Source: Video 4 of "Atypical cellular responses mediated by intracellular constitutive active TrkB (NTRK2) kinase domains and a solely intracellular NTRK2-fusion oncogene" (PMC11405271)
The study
The authors express TrkB, mutated TrkB and related kinase constructs in cell lines without adding the natural ligand, and examine cell shape, the actin cytoskeleton, signalling and gene expression.

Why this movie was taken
It is part of a live-imaging comparison of actin in cells expressing normal (wild-type) TrkB or a mutant. This file shows the mutant TrkB-YFF, in which two neighbouring tyrosines of the kinase activation loop (Y705 and Y706) are replaced by phenylalanine. Living human HEK293 cells were co-transfected with TrkB-YFF and GFP-actin and imaged about a day later on a confocal microscope. The single greyscale channel is GFP-actin (brighter means more labelled actin); TrkB itself is not visible. It is a closer view; a companion movie gives the overview. The clock printed in the frames runs from 0 to 257.69 s over 74 frames, about 3.5 s apart if evenly spaced. Scale bar 25 µm.

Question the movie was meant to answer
How do the shape, the edge and the actin of cells expressing this TrkB mutant behave over a few minutes?

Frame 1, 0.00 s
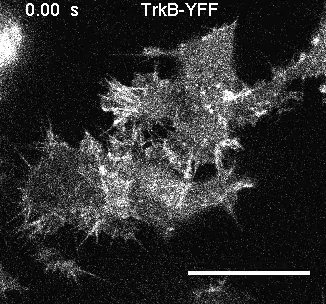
TrkB is a receptor tyrosine kinase. Normally BDNF pairs two receptors, which phosphorylate each other on activation-loop tyrosines; signalling through adaptors, PI3K and Rho-family GTPases can then reshape actin. In TrkB-YFF, two of those tyrosines are phenylalanine and cannot be phosphorylated, and no ligand is added. The movie therefore asks what actin does when the receptor is present but this activation step is altered. GFP-actin reports both free monomer and filaments, so diffuse signal is partly a soluble pool and cytoplasmic thickness, while sharp lines and rims are more likely filament-rich.

At the start the cells are spread and attached, probably as two or more touching HEK293 cells whose borders are hard to trace. Thin spikes, probably filopodia or retraction fibres, radiate from the margin of the lower-left cell, and a fan of parallel bundles crosses the free edge of the upper cell. That upper cell also has a broad sheet drawn to a pointed corner, as expected of an edge held at an adhesion. Between the cell bodies, actin-rich strands and a curved rim surround dark gaps, which could be intercellular spaces, folds or vacuoles. Thick stress fibres are not obvious. A single frame cannot tell whether these edges are growing, retracting or stable.

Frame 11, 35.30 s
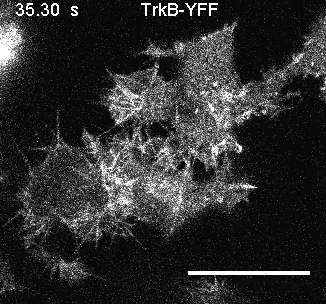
The cells stay anchored while their margins remodel within tens of seconds, so edges ambiguous at the start are now clearly dynamic. On the lower-left cell, one upper spike lengthens by roughly 2 µm, mostly in the first 20 s, and swings upright. That growth makes a filopodium likelier than a passive retraction fibre, probably driven by formin- or Ena/VASP-assisted elongation of bundled actin.

The upper cell's fan reaches outward until about 18 s, then draws in, while a thin sheet spreads beside it between a spike and an actin strand. At the lower right, a long spike disappears and a broader lobe fills out nearby, perhaps as branched, Arp2/3-type growth takes over. The pointed upper corner barely moves, consistent with firm adhesion.

Between the cell bodies, strands thin out in one gap, another changes outline and a small new one opens, favouring bridged intercellular spaces over vacuoles. TrkB-YFF cells therefore retain active actin turnover, but this movie alone cannot attribute it to the receptor.

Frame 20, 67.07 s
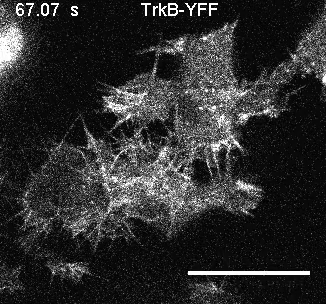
The cells keep probing while their bodies stay anchored, and protrusions now reach neighbouring structures. The upright filopodium on the lower-left cell pivots about its base with little change in length, while a spike at the border with the brighter neighbour, probably the neighbour's own because its core runs into that cell's margin, grows by about 3 µm. By 63 s the two tips meet or overlap in projection, forming a tent that probably joins two cells. In HEK293T cells, filopodia sweep in this way as their actin shafts twist [PMC8960877]; cortical actin flow dragging the base is an alternative. Whether the tips adhere is unknown.

Across the lower gap, the upper cell's bright rim sends finger-like actin bundles toward the opposite cell, one at first and about three by the end. They look like extending filopodia, though rim retraction could also draw out bridges. The small gap that had opened beside it closes.

The thin sheet spread earlier by the upper cell withdraws, leaving a rounded edge and a bare strand, while the fan's bundles align and push slightly outward. The lower-right lobe advances 1–2 µm and its spike broadens, supporting a local shift toward sheet-like growth.

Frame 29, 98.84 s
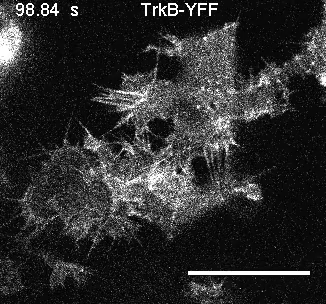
The cells trade one protrusion for another while their bodies stay anchored, so the actin keeps turning over without net movement. The upper cell's fan lengthens by roughly 1–2 µm and resolves into separate parallel bundles, as expected if filaments grow at the tips while crosslinkers such as fascin hold them together. The sheet edge beside it becomes angular and spiky.

The lower-right lobe does the reverse: between about 67 and 81 s its lower part fades to about a third of its signal with its outline in place, leaving a narrow arm that later carries a thin new spike. Its spread was therefore transient. Fading in place rather than from the edge inward suggests that the sheet lifts off the substrate out of the focal plane, as a weakly attached ruffle would, or thins; edge-first retraction fits less well.

The tented filopodia part at about 88 s, touch again at 92–95 s and part once more by 99 s, so any contact is brief and weak. Across the lower gap, the fingers become four or so thin, parallel strands reaching the opposite cell. Strands crossing the central gap rearrange to leave a rounder opening, a second opening of about 5 µm² appears just below it, and the small gap nearby reopens.

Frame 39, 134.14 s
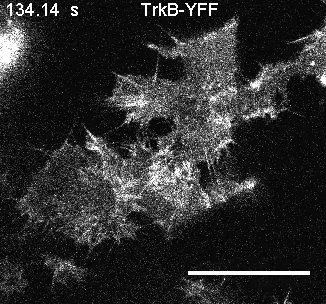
Sheet-like growth now overtakes several of the actin spikes while the cell bodies stay anchored. On the upper cell, the fan's bundle tips draw back by about 2–3 µm, mostly before 116 s, as the neighbouring sheet advances its corner by roughly 2 µm and fills in around them. The bundles probably end up embedded in a branched, Arp2/3-type network, though retrograde flow could also pull them inward.

The lower gap starts to close at about 106 s, and its inner part shrinks from about 15 to 6 µm² by 134 s. Actin-rich cytoplasm moves in there first, where no filopodia crossed, while the right-hand strands fade and two strands beside it still span the open part. Filopodia are therefore not needed for the sheet to enter this gap. The opening below the rounder one shrinks to about half.

The lower-right protrusion flares into a small triangular sheet, then dims in place by about 120 s to a narrow, actin-rich arm, another failed attempt to spread. Freed from its partner, the lower-left cell's filopodium reaches about 9 µm at 106 s, then fades and shortens, as expected of unattached filopodia. The pointed upper corner still holds.

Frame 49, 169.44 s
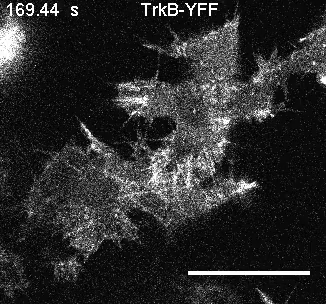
The upper cell's rim now advances about 5 µm across the strand-crossed part of the lower gap, onto or against the opposite cell, closing most of it from about 130 s. Two filopodia span this part until the rim covers them, so here they precede the edge by about a minute; as the strand-free part closed first, they may mark a path but do not appear to be required. From about 152 s comb-like actin bundles stand at the gap's inner side, where the cells already overlapped, so they are not simply the spanning filopodia merged. One focal plane cannot separate overlap from abutment.

Elsewhere the balance reverses. The upper cell's fan sends out a spike until about 152 s, then its sheet corner withdraws roughly 2 µm, exposing blunt parallel bundles; the earlier takeover by sheet growth was therefore temporary. The lower-left cell loses its long filopodium by about 160 s, while the neighbour's spike beside it lengthens by 2–3 µm. The lower-left cell's outer margin draws back by 1–2 µm and its lower edge pushes out a lobe. The opening under the central one enlarges again.

The pointed upper corner holds but grows a thin filopodium, so an anchored site can still elongate actin, probably by tip polymerization.

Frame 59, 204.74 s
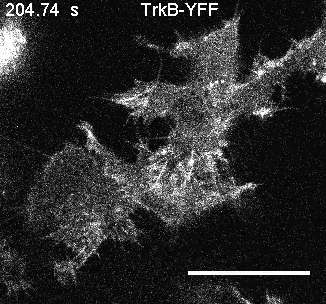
The upper cell gathers its spread fan into one pointed protrusion. Its blunt bundles curl and bunch by about 180 s, then converge, and a thin filopodium projects about 3 µm beyond the old edge by 187 s and about 5 µm by 194 s, where it largely persists. Lateral zippering by crosslinkers such as fascin, with polymerization at the tip, could produce this.

In the contact zone, the comb-like bundles become fewer, longer, oblique strands while most of the remaining gap fills in. Actin bundles are probably being incorporated into the spreading sheet, although overlapping cells could look similar.

On the arm between the upper cell and its right-hand neighbour, an actin cable that lay inside a spiky fringe becomes the margin itself as the fringe draws back by about 205 s. A straight cable suggests tension; myosin is not shown. The tall filopodium of the lower-left cell's neighbour shortens slightly, thickens and bends, while the lower-left cell's lower edge pushes about 2 µm to a small nearby patch. The outermost strands across the central gap disappear while a few inner ones remain, and the two central openings merge into a larger one crossed by a single thin strand.

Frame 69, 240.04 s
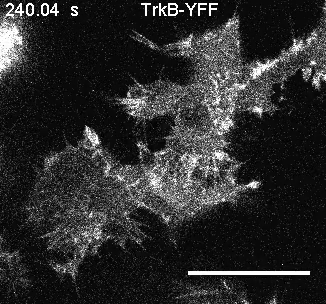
The cells shorten several long protrusions while short spikes appear elsewhere, so the bodies stay anchored but their actin keeps redistributing. The thin filopodium on the upper cell's pointed protrusion shortens by 2–3 µm, mostly late, and the thick base draws back about 1.5 µm into a blunt actin-rich front with short filopodia; the zippered bundle was therefore temporary. The strand linking this front to the arm above, already bowed and so probably slack, detaches from the arm by about 212 s and shortens to a stub, while that arm's forked filopodium extends slightly and straightens.

The tall filopodium of the lower-left cell's neighbour shortens and swells into a paddle, and the lower-right spike ends in a bright knob, perhaps as filaments fold or compact during retraction. The lower-left cell's lower margin breaks into parallel spikes.

In the contact zone, bundles keep shifting and rearranging within an otherwise stable overlap. Dim pockets on its right still hold roughly a third of the surrounding signal, whereas the earlier open gap held almost none, so a thin, actin-poor layer probably covers them, unless light blurs in from their edges. The right-hand arm keeps its cable-like edge, and rounded protrusions, perhaps blebs or ruffles, appear nearby.

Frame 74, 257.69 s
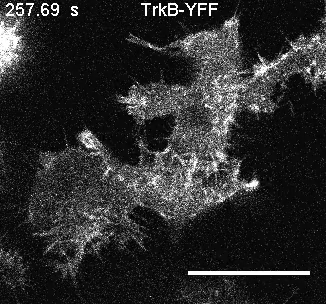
The cells end the movie still rebuilding their edges around anchored bodies. On the upper cell's right-hand arm, the cable-like edge sprouts short filopodia from about 250 s, so an edge that may be under tension can still nucleate protrusions. The upper cell's blunt front loses another 1–2 µm of its filopodia, while the margin of the arm above smooths into a convex sheet.

In the contact zone, short actin bundles and the dim pockets persist, so the two cells stay joined without smoothing into a uniform sheet. A curved actin rim firms up along the lower side of the central opening, perhaps a contractile or adhesive border.

The paddle on the lower-left cell's neighbour tilts outward and broadens, showing a bright outline around a dimmer core, so it may be a small folded or swollen sheet rather than a compacted bundle. The lower-left cell spreads a small new sheet from its upper outer flank, and its lower lobe stays spiky. TrkB-YFF cells thus remain protrusive without net movement, but attributing this to the receptor needs the wild-type comparison.

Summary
Cells reshape their edges by polymerizing actin into bundled spikes or thin sheets, while adhesions resist and disassembly or myosin pulls protrusions back. GFP-actin shows these structures, but not the regulators or TrkB-YFF itself.

The cell bodies stayed anchored for 258 s while their margins remodelled and the cluster's spread area fell by roughly 10%, mostly between about 85 and 200 s. By 67 s, filopodia probably belonging to the lower-left cell and its neighbour had met in projection, and actin fingers spanned the lower gap. The lower-right lobe spread, then faded in place between 67 and 81 s. Sheet growth partly enclosed the upper cell's fan by 134 s. The lower gap closed between about 106 and 180 s, first where no filopodia crossed it, leaving a few dim pockets. The fan converged into a pointed protrusion by 194–205 s, then shortened to a blunt front by 258 s, several micrometres behind its starting edge. The neighbour's tall filopodium became a paddle, and the right-hand arm's straight edge sprouted short filopodia from about 250 s.

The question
The movie answers the question partly. It clearly shows that these cells keep a spread, irregular shape and some fixed sites, notably the pointed upper corner, while filopodia and sheets form, interconvert and retract within tens of seconds. Actin shifts between spikes, bundles and edge-rich zones, without obvious thick stress fibres. The frames at 0, 67, 134, 205 and 258 s show this best. Phosphorylation of Y705 and Y706 on the mutant receptor is therefore not needed for the protrusions seen, assuming these cells express it.

The companion movies add a contrast. In the wild-type overview most cells are rounded with a smooth actin cortex, and in the wild-type detail a rounded cell repeatedly pushes out blebs; a minority are spread or spiky. In the TrkB-YFF overview most in-focus cells are spread and spiky. This fits wild-type TrkB rounding cells without added ligand, and the YFF change removing that effect. One field each, possibly different focal heights, unseen receptor expression and no receptor-free control keep this tentative.

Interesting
First, actin fingers crossed part of the lower gap about a minute before the upper cell's rim advanced there, yet the strand-free part closed earlier. The fingers may guide contact locally, but do not appear to be required. The order is fairly clear, the causal role uncertain. Imaging membrane and cadherin in three dimensions while inhibiting formins or Arp2/3 would test it.

Second, a slender filopodium thickened after about 187 s into a paddle with a bright outline and dimmer core at the end. It could be a folded sheet or swollen membrane rather than a compacted bundle. The shape change is clear, its structure uncertain. A membrane marker with fascin and Arp2/3 labels, in fast z-stacks, would distinguish these.

Third, strand-crossed central gaps merged into a larger, cleaner opening with an actin rim by 258 s, although a few strands remained at its outer side. Bridges may be lost as tension rounds the border. I am fairly sure of the change, but not of tension. Myosin imaging, laser cutting of the rim and blebbistatin would test it.

